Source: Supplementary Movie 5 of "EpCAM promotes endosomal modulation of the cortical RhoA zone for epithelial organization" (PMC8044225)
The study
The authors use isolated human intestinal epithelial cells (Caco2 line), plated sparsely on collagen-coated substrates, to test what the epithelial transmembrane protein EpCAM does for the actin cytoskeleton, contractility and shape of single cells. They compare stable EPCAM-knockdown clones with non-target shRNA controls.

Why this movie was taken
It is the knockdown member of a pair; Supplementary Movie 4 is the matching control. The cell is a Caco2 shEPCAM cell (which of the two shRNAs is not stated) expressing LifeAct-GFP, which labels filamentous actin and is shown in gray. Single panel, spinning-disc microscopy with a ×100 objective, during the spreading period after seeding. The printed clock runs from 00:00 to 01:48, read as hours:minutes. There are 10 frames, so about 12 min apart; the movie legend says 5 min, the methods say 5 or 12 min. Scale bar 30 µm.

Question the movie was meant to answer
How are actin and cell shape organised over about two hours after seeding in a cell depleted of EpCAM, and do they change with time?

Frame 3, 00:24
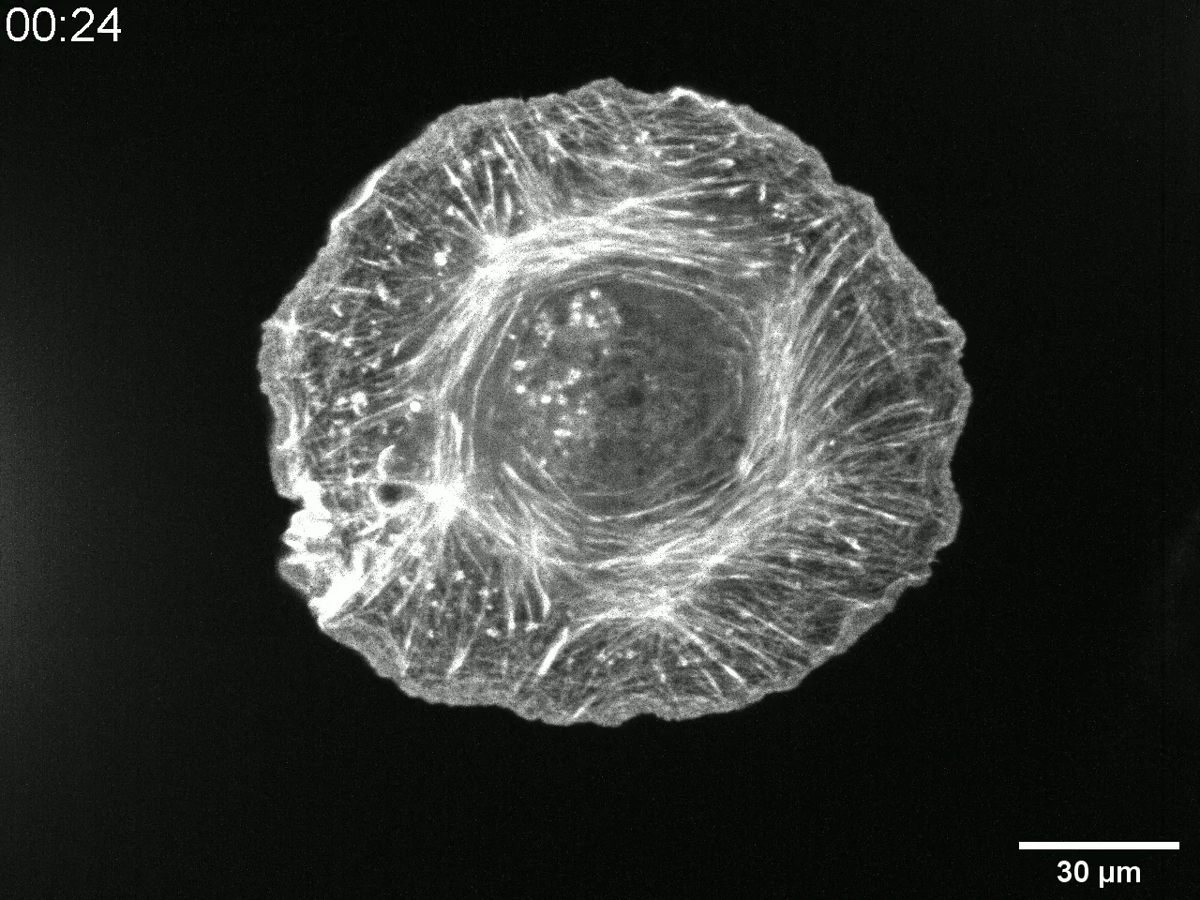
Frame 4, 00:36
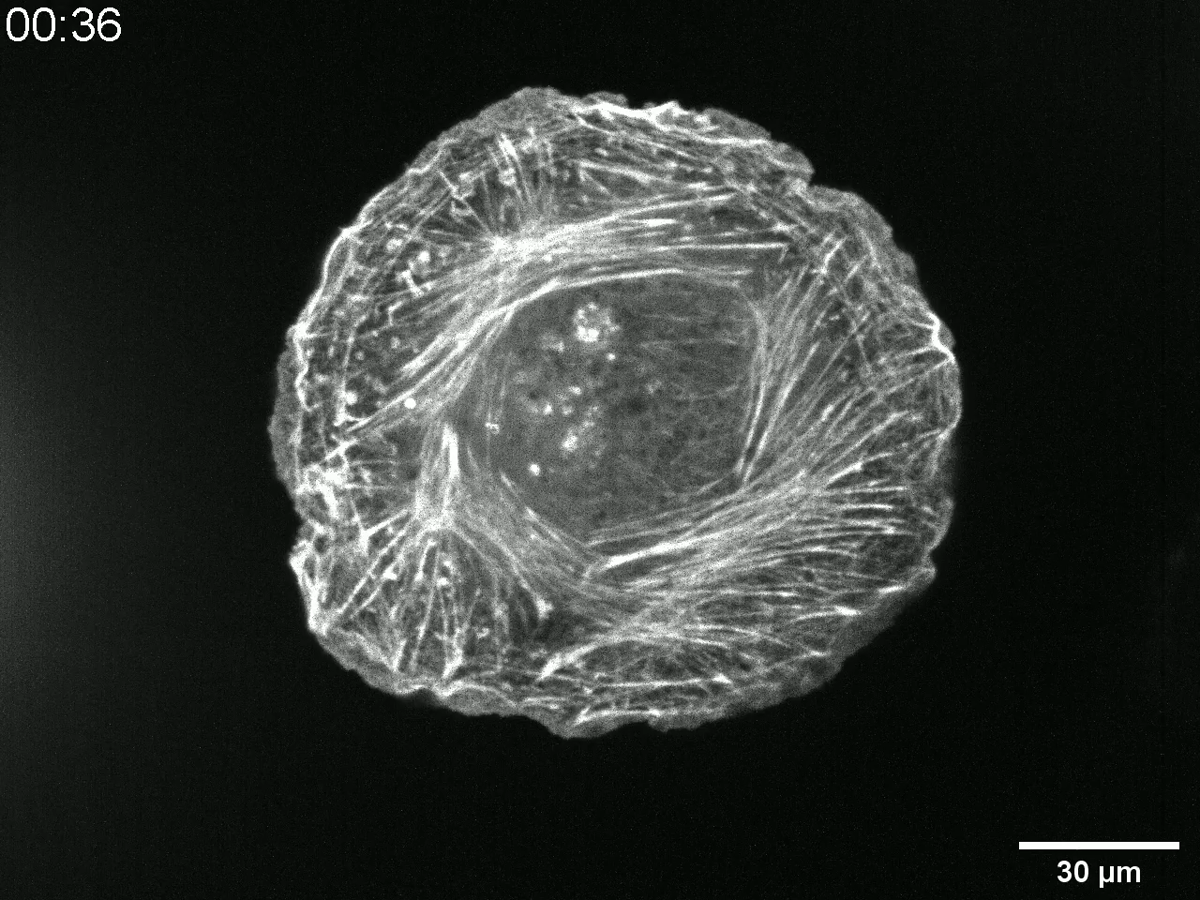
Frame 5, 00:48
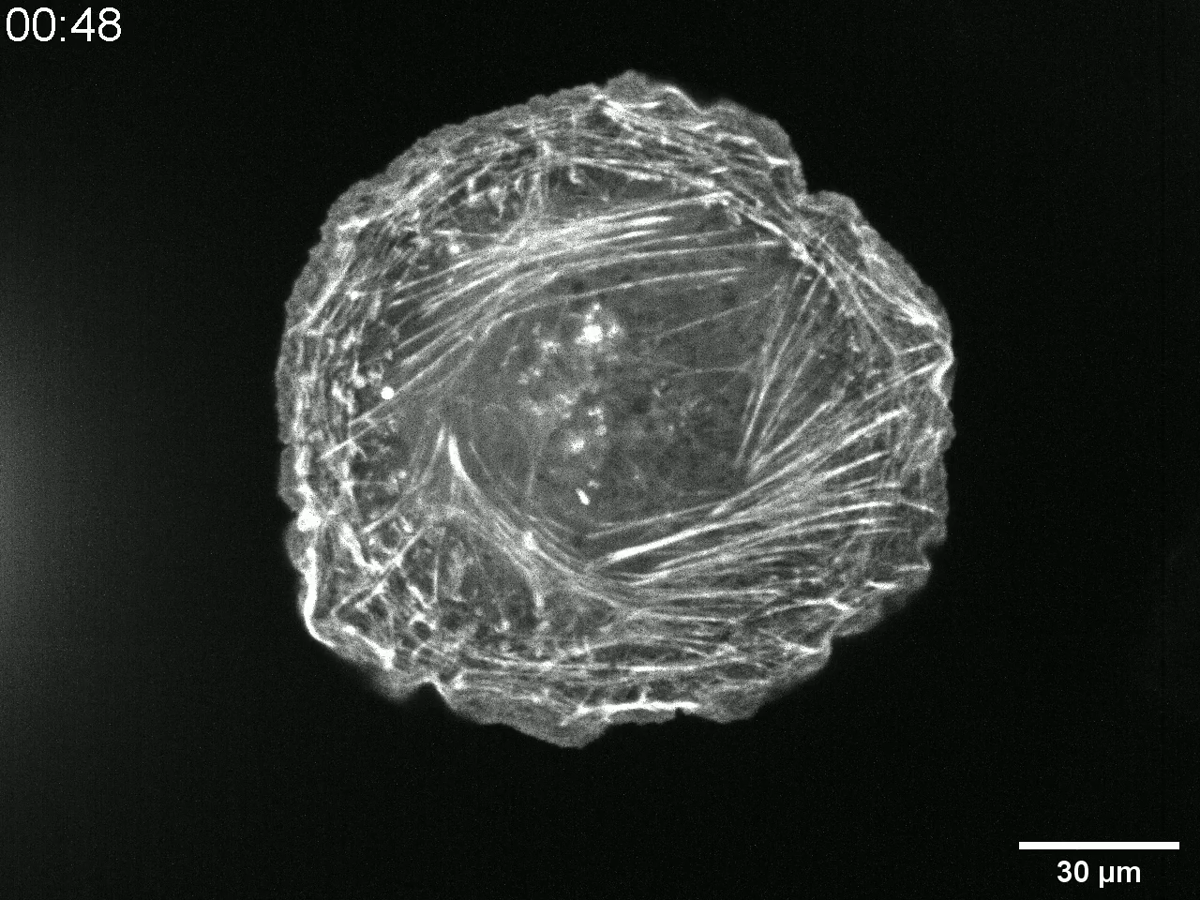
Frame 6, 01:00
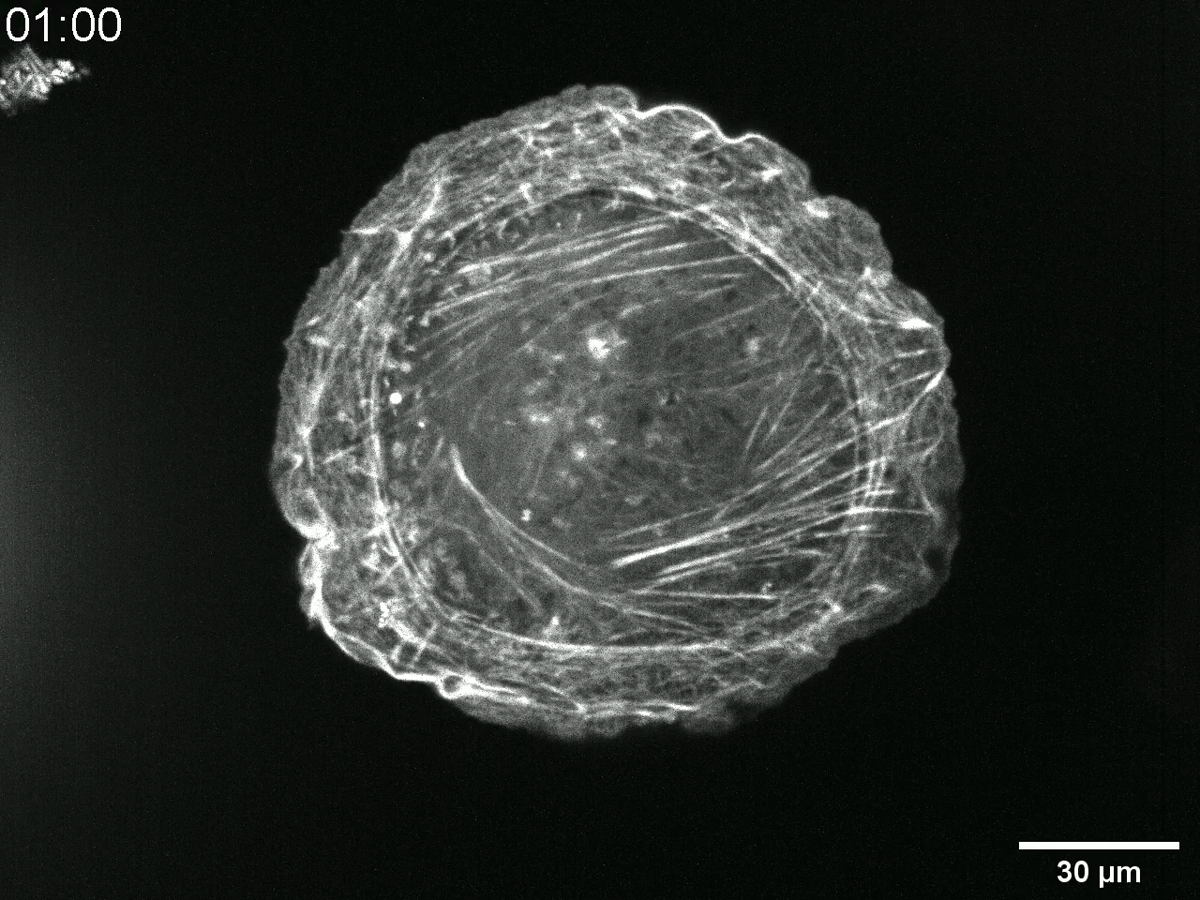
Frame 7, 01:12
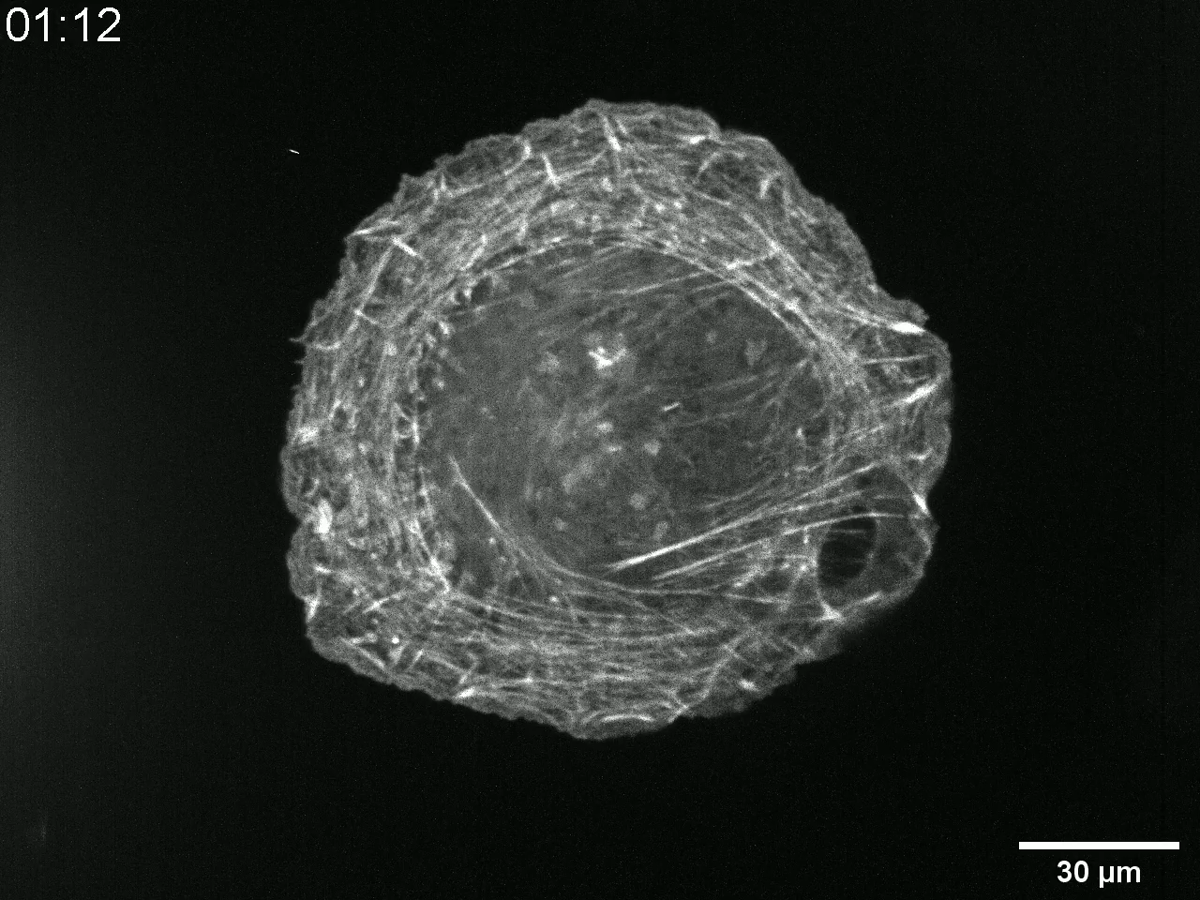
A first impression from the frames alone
One cell builds two actin rings in succession, the second outside the remnant of the first. Seen: the first ring bends around nodes at 00:24 and opens at 00:36. Only a curved lower-left remnant is left when a wider, nearly continuous ring (about 90 µm by the printed bar) stands outside it at 01:00. The second ring then broadens into a belt, and its inner border moves in to about 70 µm by 01:24. Known: transverse arcs form near the edge and flow inward under myosin II. Inference: circumferential contractile actin may be renewed from the edge in generations, with the old ring dismantled rather than maintained. The background only asks whether actin changes with time, so a cyclic rebuild would be new. A focal shift between basal bundles and higher arcs is the main alternative.

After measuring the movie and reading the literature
Second actin ring forms outside a dissolving first
In the one filmed EpCAM-depleted gut cell, the first circular bundle of actin opens into slanted cables that fade, while a second, wider ring appears nearer the edge and ends up closer to the centre, so this cell's actin was not frozen during its first hour.

What cannot be tested comes first. This is one cell, sampled every 12 minutes in one plane, without adhesion or myosin markers, and the paper has no second knockdown LifeAct movie. Mechanism, generality and any role of EpCAM are therefore open.

What is seen is clear. A ring of actin surrounds the cell centre at 00:12-00:24, develops nodes and opens into long slanted cables by 00:36-00:48. Meanwhile new circumferential bundles appear further out, and at 01:00 they form a nearly continuous ring 86-90 µm across by the printed bar, with remnants of the first inside. At 00:48 and 01:00 the inner and outer bands each carry more ridges than the gap between them, with bootstrap intervals excluding zero. The inner cables then fade. The belt's strongest band is nearer the centre by 01:36, although 01:24 is ambiguous. My first statistic, absolute ridge coverage, proved no better than scrambled texture, so I rely on band contrasts and on the images.

Expansion of the first ring into the second is very unlikely, because both coexist and two of three tracked cables hardly move before fading. A height change is the serious rival. Published Caco-2 work places a concentric ring dorsally and tilted immobile fibres ventrally, and the edge looks least sharp at 01:00. Against it, both structures are sharp together, and radial-fibre tips stay sharp after the central cables have gone.

I infer two overlapping waves of arcs: the first partly matures into cables that fail, and the second flows inward. Arc flow, fusion and removal of slack fibres are established in other cells. One fixed knockdown cell shows paxillin-lined cables inside an arc belt, and another has myosin-IIA in its belt. 'Generations' describes one replacement here; 'cyclic' is not supported.

The paper plots arc lifetime, into whose range the first ring falls, but cites this movie for an 'apparent frozen state' and draws the knockdown as 'no remodeling'. That suits the final 24 minutes better than the preceding hour. The one control LifeAct cell shows a weak analogue and then polarises.

The ingredients are known. What remains is the order, circular then slanted then circular again, in 1 of 1 cell. In the passages I opened, related sequences stop at circular or proceed to linear. Z-stacks every 30 s with paxillin and myosin markers in many knockdown and control cells would settle whether it is real, common and specific.

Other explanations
1. Focal or height change, both structures present throughout (about 25%). For: in Caco-2 a dorsal concentric ring and ventral immobile tilted fibres coexist (PMC12387757); edge width peaks in frame 6. Against: both are sharp together in frames 5-6; sharp radial-fibre tips remain in frames 7-10 when the chords have gone, so ventral chords should still be in focus. A dorsal first ring could have left focus.
2. First ring expands into the second (under 5%). Against: inner and outer bands coexist with a gap in frames 5-6.
3. Bleaching, saturation, splice or display (under 5%). Against: dimming-corrected bands change in opposite directions and features persist across frames.
4. Other or unresolved (about 10%).
Within the preferred account, two discrete pulses cannot be told from uneven continuous arc flow at 12-min sampling. The gap in frames 5-6 favours a pulse but is one event.

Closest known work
Nearest: PMC12387757 (opened, passages). Isolated Caco-2 with immobile tilted ventral stress fibres plus a dorsal concentric actomyosin ring moving inward and clockwise. Same: cell line, both architectures. Different: steady coexistence, no EpCAM loss, no replacement of one ring by another in the passages read.
PMC6432717 (opened, passages): non-keratinocyte epithelial cells mostly stay at the circular stage with sparse, dynamic ventral fibres; in EGF-treated NBT-II an actin array assembles at the periphery and disassembles centrally. Different: confined cells, no discrete second ring.
PMC4714978 (opened, passages): arcs flow inward, fuse into ventral stress fibres; fibres without tension are disassembled. Different: U2OS.
PMC9922260 (opened, passages): radial fibres tilt, then become linear, rather than circular again.
Left as new: only the order seen in one cell, circular, tilted chords, circular again.

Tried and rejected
- Absolute ridge coverage: no better than phase-randomised texture, so replaced by band contrasts with bootstrap.
- Sector trough count: supportive in frames 5-6 but also high in frames 2 and 4, so not used alone.
- Whole-annulus orientation index: mixes chords and rings.
- Texture-threshold inner border: its outward move from 22 to 32 µm mainly reflects loss of inner bundles.
- Steepest-rise border: usable in frames 6 and 9; scattered in 7, 8 and 10.
- Top-chord tracking failed.
- Handedness not claimed, since image mirroring is unknown.
- Frames 1-2: equivalent diameter jumps 217 to 641 px in one step, too coarse to interpret.

